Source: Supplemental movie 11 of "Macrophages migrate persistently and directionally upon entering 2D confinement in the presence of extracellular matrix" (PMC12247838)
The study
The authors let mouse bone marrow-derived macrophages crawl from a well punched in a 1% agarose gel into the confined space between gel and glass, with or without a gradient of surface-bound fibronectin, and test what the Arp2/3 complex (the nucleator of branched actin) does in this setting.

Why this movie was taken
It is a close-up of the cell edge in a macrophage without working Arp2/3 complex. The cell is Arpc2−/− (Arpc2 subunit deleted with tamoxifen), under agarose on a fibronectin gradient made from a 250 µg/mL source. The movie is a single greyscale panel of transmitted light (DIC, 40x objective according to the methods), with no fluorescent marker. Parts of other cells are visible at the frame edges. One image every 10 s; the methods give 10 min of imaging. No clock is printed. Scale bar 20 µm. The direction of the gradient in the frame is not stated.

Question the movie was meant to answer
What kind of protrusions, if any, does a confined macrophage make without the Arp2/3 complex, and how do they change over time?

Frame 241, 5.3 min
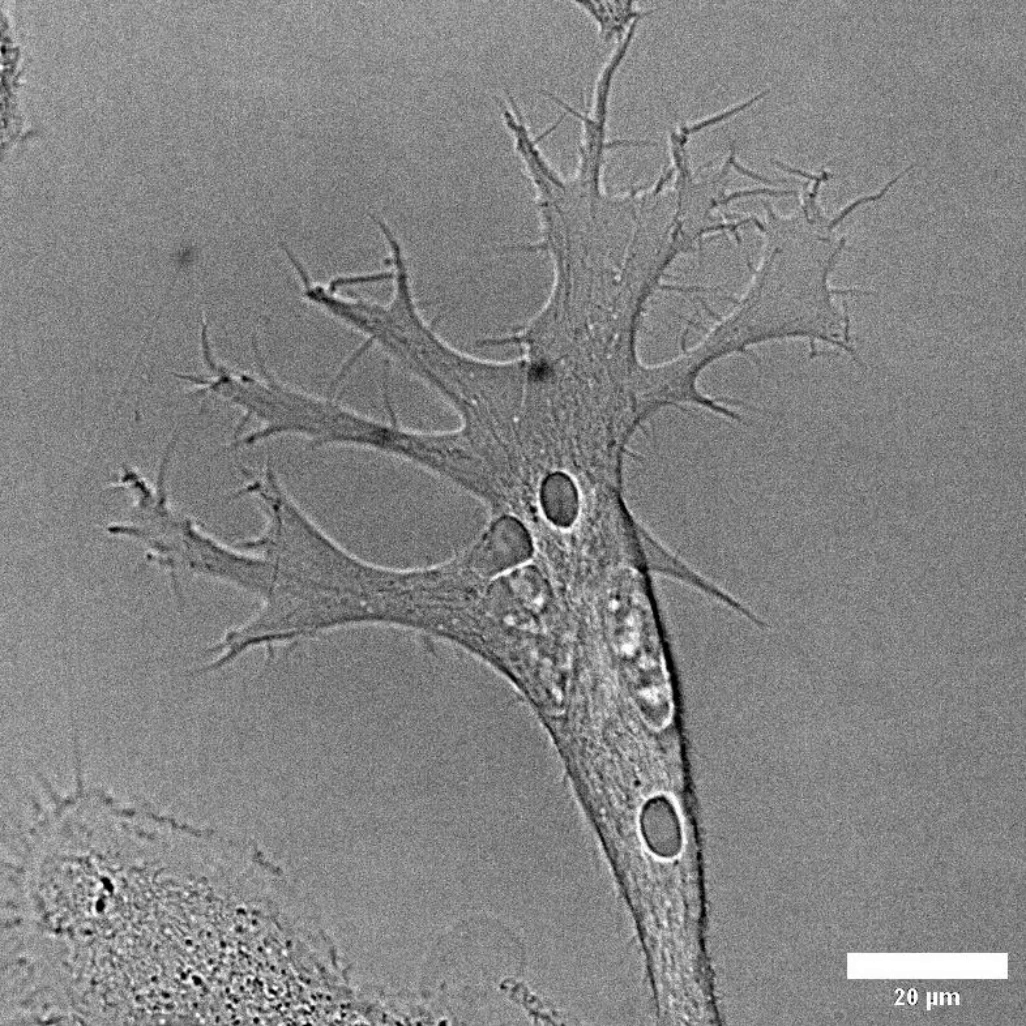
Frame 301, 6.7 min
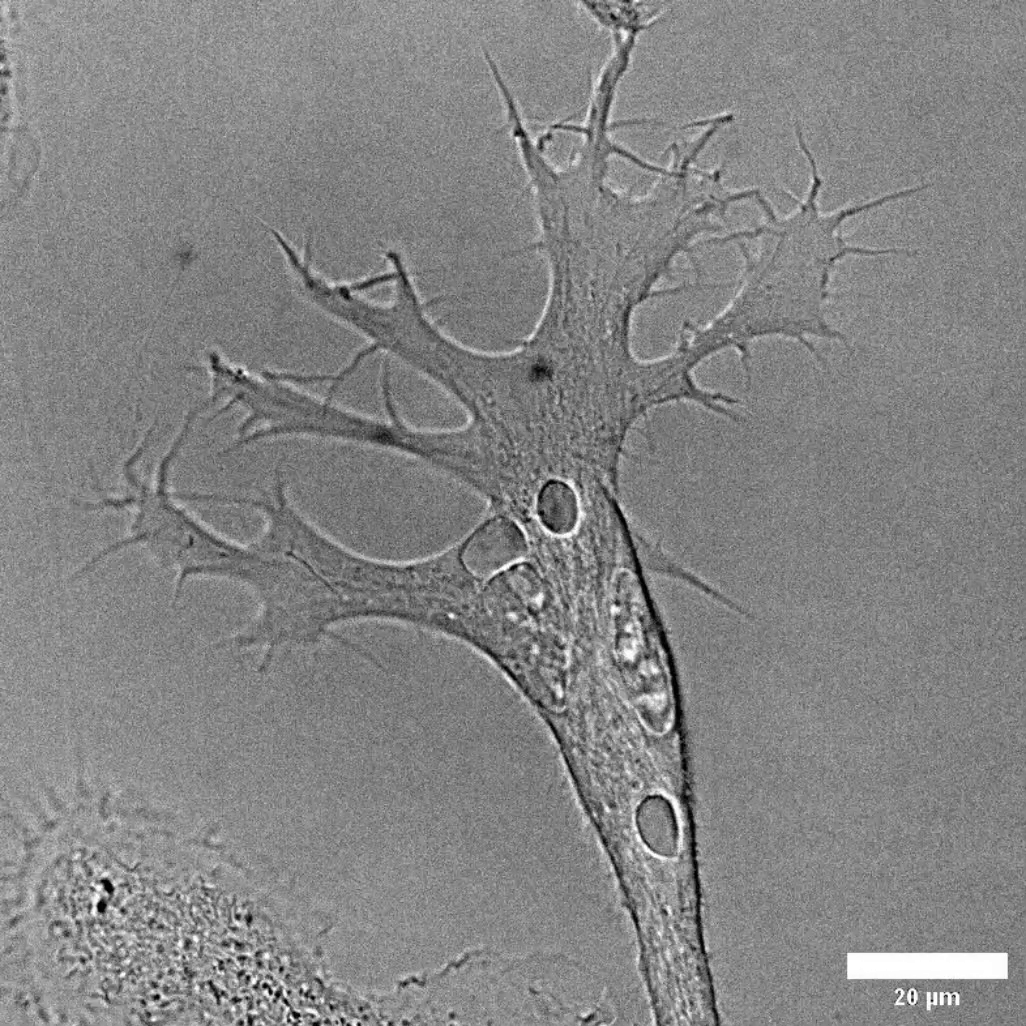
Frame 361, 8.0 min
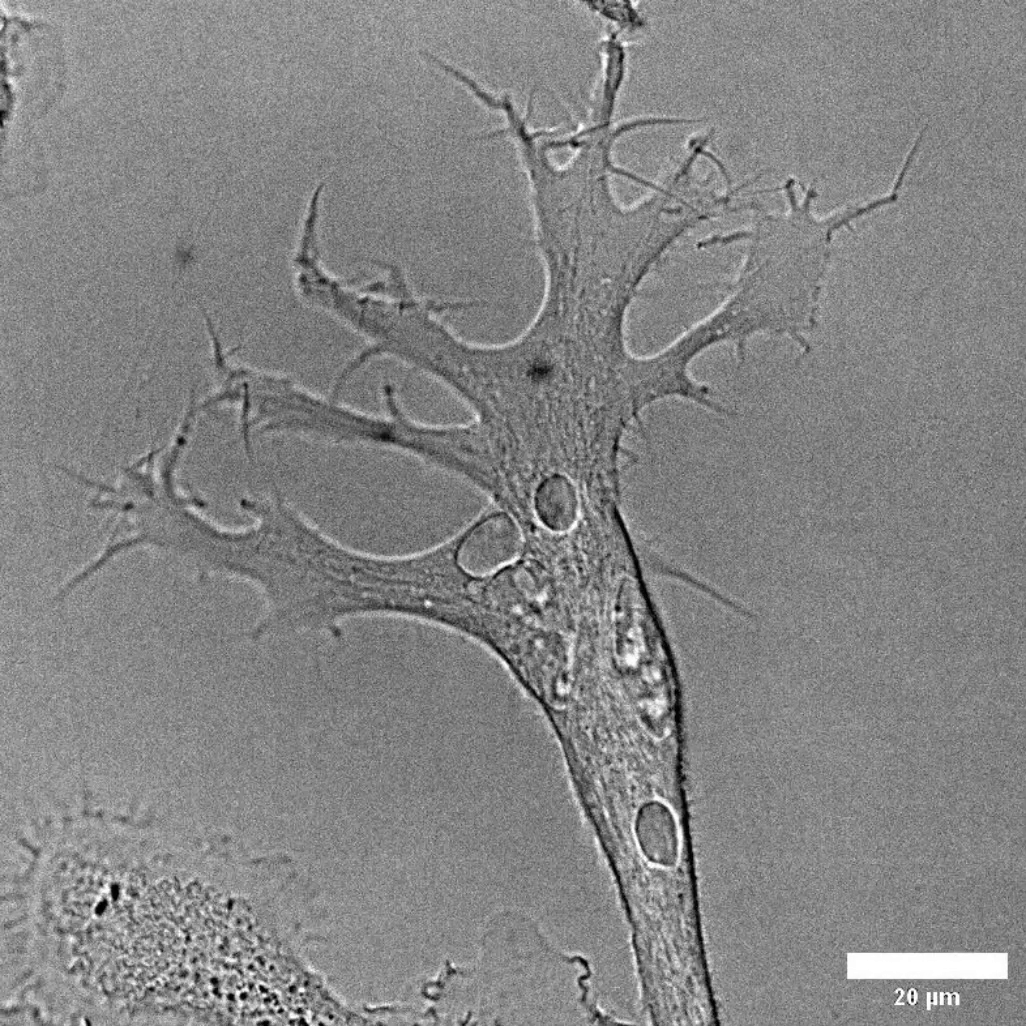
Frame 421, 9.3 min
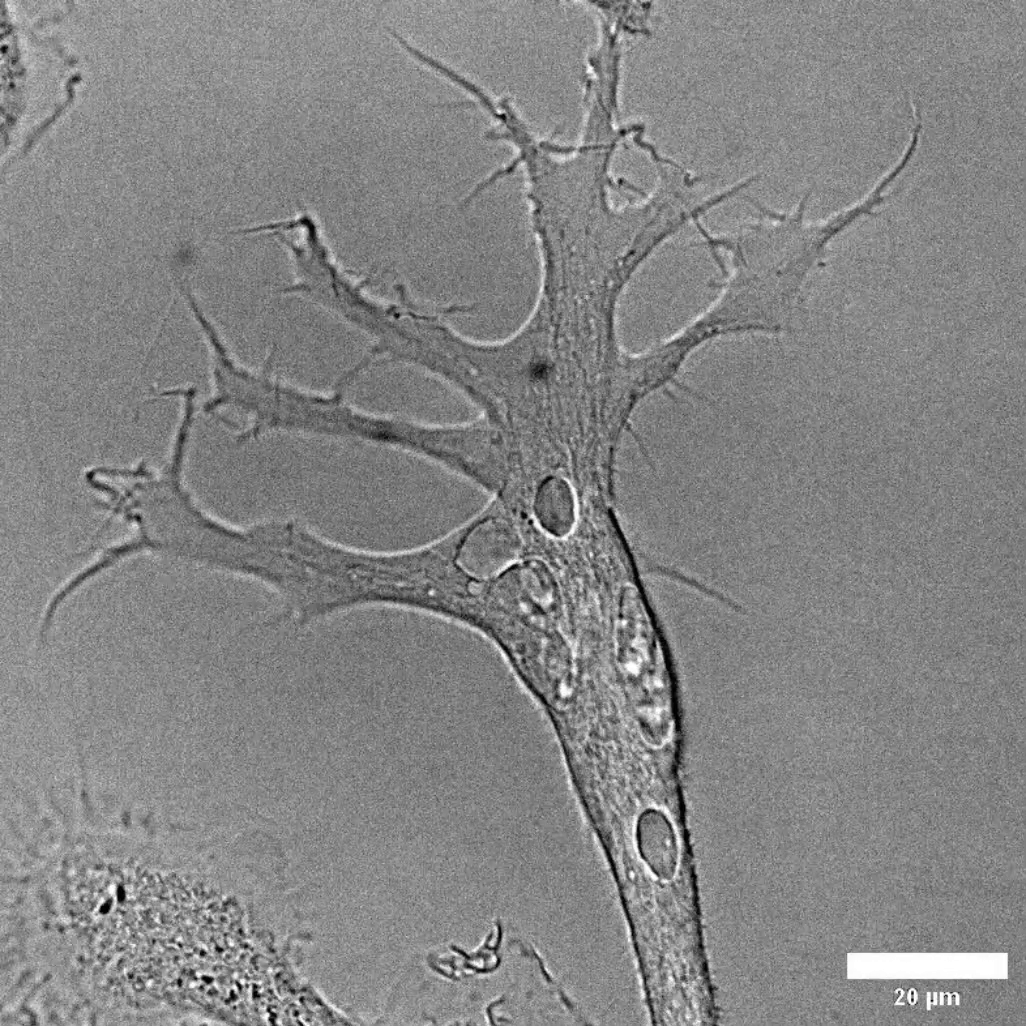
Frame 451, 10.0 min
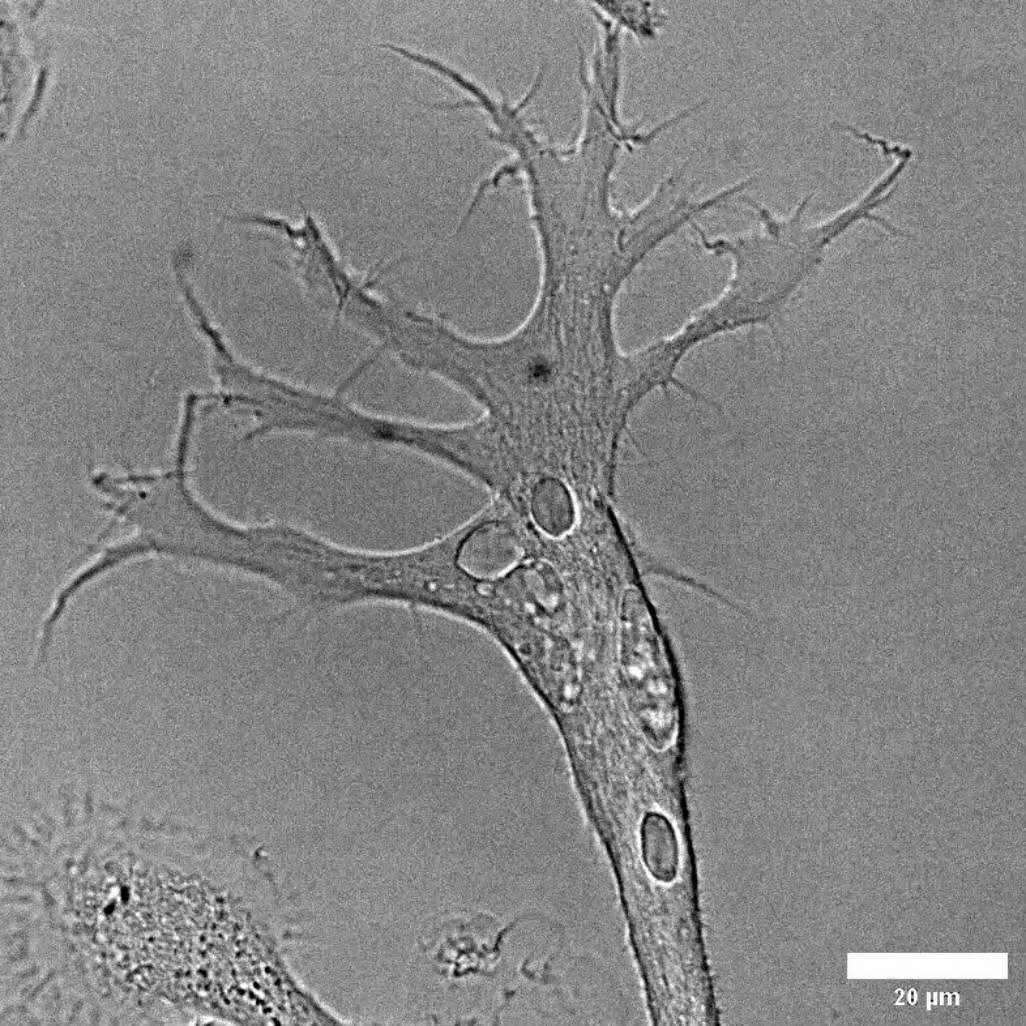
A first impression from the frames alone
A spike that reaches a neighbour thickens, persists and seems to become an arm while its lobe narrows. Seen: a thin spike reaches the neighbour at about 4.8 min, then thickens, spans the gap to the end and bears side spikes. The lobe behind it narrows, yet the small web at its base appears to lie several µm farther forward by 8-10 min. This is one of few places where cytoplasm seems to advance. Known: anchored filopodia and tunnelling nanotubes can bear load. Inference: contact may give an unbranched bundle enough anchorage to be filled by cytoplasm, a possible route for making arms without Arp2/3. Tension between the cells could also draw the lobe out.

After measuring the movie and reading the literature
A spike bridging to a neighbour thickens
In one macrophage that cannot build branched actin, the one spike that reached an object at the frame edge lasted and thickened into a narrow arm; at least one spike that touched nothing did so too, more slowly, so contact is not needed and whether it helps cannot be told from a single case.

A macrophage without the Arp2/3 complex cannot make the branched actin that fills a lamellipodium, so how a thin spike becomes a solid arm is a fair question. The first reader saw one spike reach a neighbour, thicken and persist, and suggested that contact supplies the anchorage. That cause cannot be tested here: there is one such contact, in one cell, without labels or cutting.

The event is real. The file holds 61 true time points, and fixed spots and contrast are stable. The spike reaches the body at the top edge at about 4.1-4.6 min; touch and overlap cannot be separated. The shaft widens from about 1.4 to about 3 um by 8 min and lasts to the end; later widths depend on the method. The lobe behind narrows. The web advances on one side only: the left web climbs about 3 um between this spike and its left neighbour, the right web stays or falls back.

Contact is not needed. A free spike on the same lobe ends at 3.4-3.8 um, like the contact shaft at mid-length, and a second free spike thickens modestly and gains side spikes as its lobe narrows. The contact spike's base was already thickening before contact. The shaft bowed after contact before it straightened, which does not suit a taut bridge drawing the lobe out.

Contact may still help, and several measurements lean that way. In the first 2.5 min the outer contact shaft gained 0.9-1.2 um, against 0.2-0.4 um in four of four free segments. By eye, the touching spike lasted (1 of 1) but only 2 of 7 free spikes did; this would happen by luck in 3 of 8 draws. A free sister spike buckled as contact was made. Against this, the one apparent self-contact lasted without widening, and two dark lines after 7 min suggest that a second shaft adds to the width.

The best reading is ordinary: surviving spikes mature into arms, and the edge climbs between neighbouring spikes while the lobe contracts elsewhere. Advance of cytoplasm between filopodia without Arp2/3 is described in fibroblasts (PMC7882613), and contact-stabilised filopodia in normal macrophages (PMC3791455). The source paper reports filopodia in general and prints this cell in Supplementary Fig. 6B without comment on the bridge. The other close-up is a blebbing cell. Survival and width of touching and free spikes of equal age, in many labelled cells, would decide it.

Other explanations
1) Contact speeds or secures filling (first reader). For: faster early widening than 4 of 4 free segments, survival 1 of 1 against 2 of 7, widening of the outer shaft follows contact, sister spike buckled. Against: not needed (free A); base thickening preceded contact; the apparent self-contact spike (from about 7.2 min) persists at 2.3-2.7 um but does not widen, so 1 of 2 contacts widened; n=1, and position at the centre of the front or a merging side spike could explain the faster rate. About 22%. 
2) Tension between cells draws the lobe out. For: lobe narrows, shaft straightens at 7-8 min. Against: the shaft first bowed and kinked (5-6.5 min), the right web recedes, both lobe edges shift left, the free right lobe narrows too. About 7%. 
3) Optical: overlapping shafts or local defocus. For: two dark lines after about 7 min, halo floor 1.4 um, late widths differ by method. Against: steady rise at three heights from 5 to 8 min, no global drift or defocus. About 13% as main cause; a likely contribution after 8 min. 
4) Tunnelling nanotube: not testable; no evidence of open continuity.

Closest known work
Nearest: PMC7882613 (opened): Arp3-deleted fibroblasts on fibronectin protrude long filopodia 'which then served as tracks for the advancement of cytoplasm in between them'. Same: Arp2/3 loss, edge advancing between filopodia. Differs: spreading fibroblasts, no agarose confinement, no contact. It cites Suraneni 2012/2015 and Wu 2012, which my searches did not return and I did not read. 
PMC3791455 (opened): normal macrophage filopodia bound to bacteria persist (15 of 25 for at least 16 min), unattached ones retract within 2 min, and stable contact is followed by a local lamellipodium. Same: contact, persistence, local advance. Differs: Arp2/3 present, bacterium as target. 
PMC8714070 (opened): neuronal branches from filopodia persist; neurons, hours. 
PMC5180355, PMC10711657 (seen in search only): actin regulation of tunnelling nanotubes. 
PMC12264731 (opened): published version of the source. 
Left as new: only a single example of a touching spike becoming an arm in a confined macrophage without Arp2/3, and a hint that it widened faster than free ones.

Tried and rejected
First script ran out of memory. First spot tracking used wrong coordinates and is void, redone in a check. Threshold-span width was noisy, replaced by halo-to-halo width. Single outliers from tracking start (y=100 at about 3 min; free B at 6.5 min) not used; free B's 3.2-3.9 um after 9.5 min may be a second line and is not used. Right-web ridge before 5 min followed other spikes. My earlier statement that free spikes thickened just as much over the same time was too strong: final mid-length width matches for spike A, early rate does not.

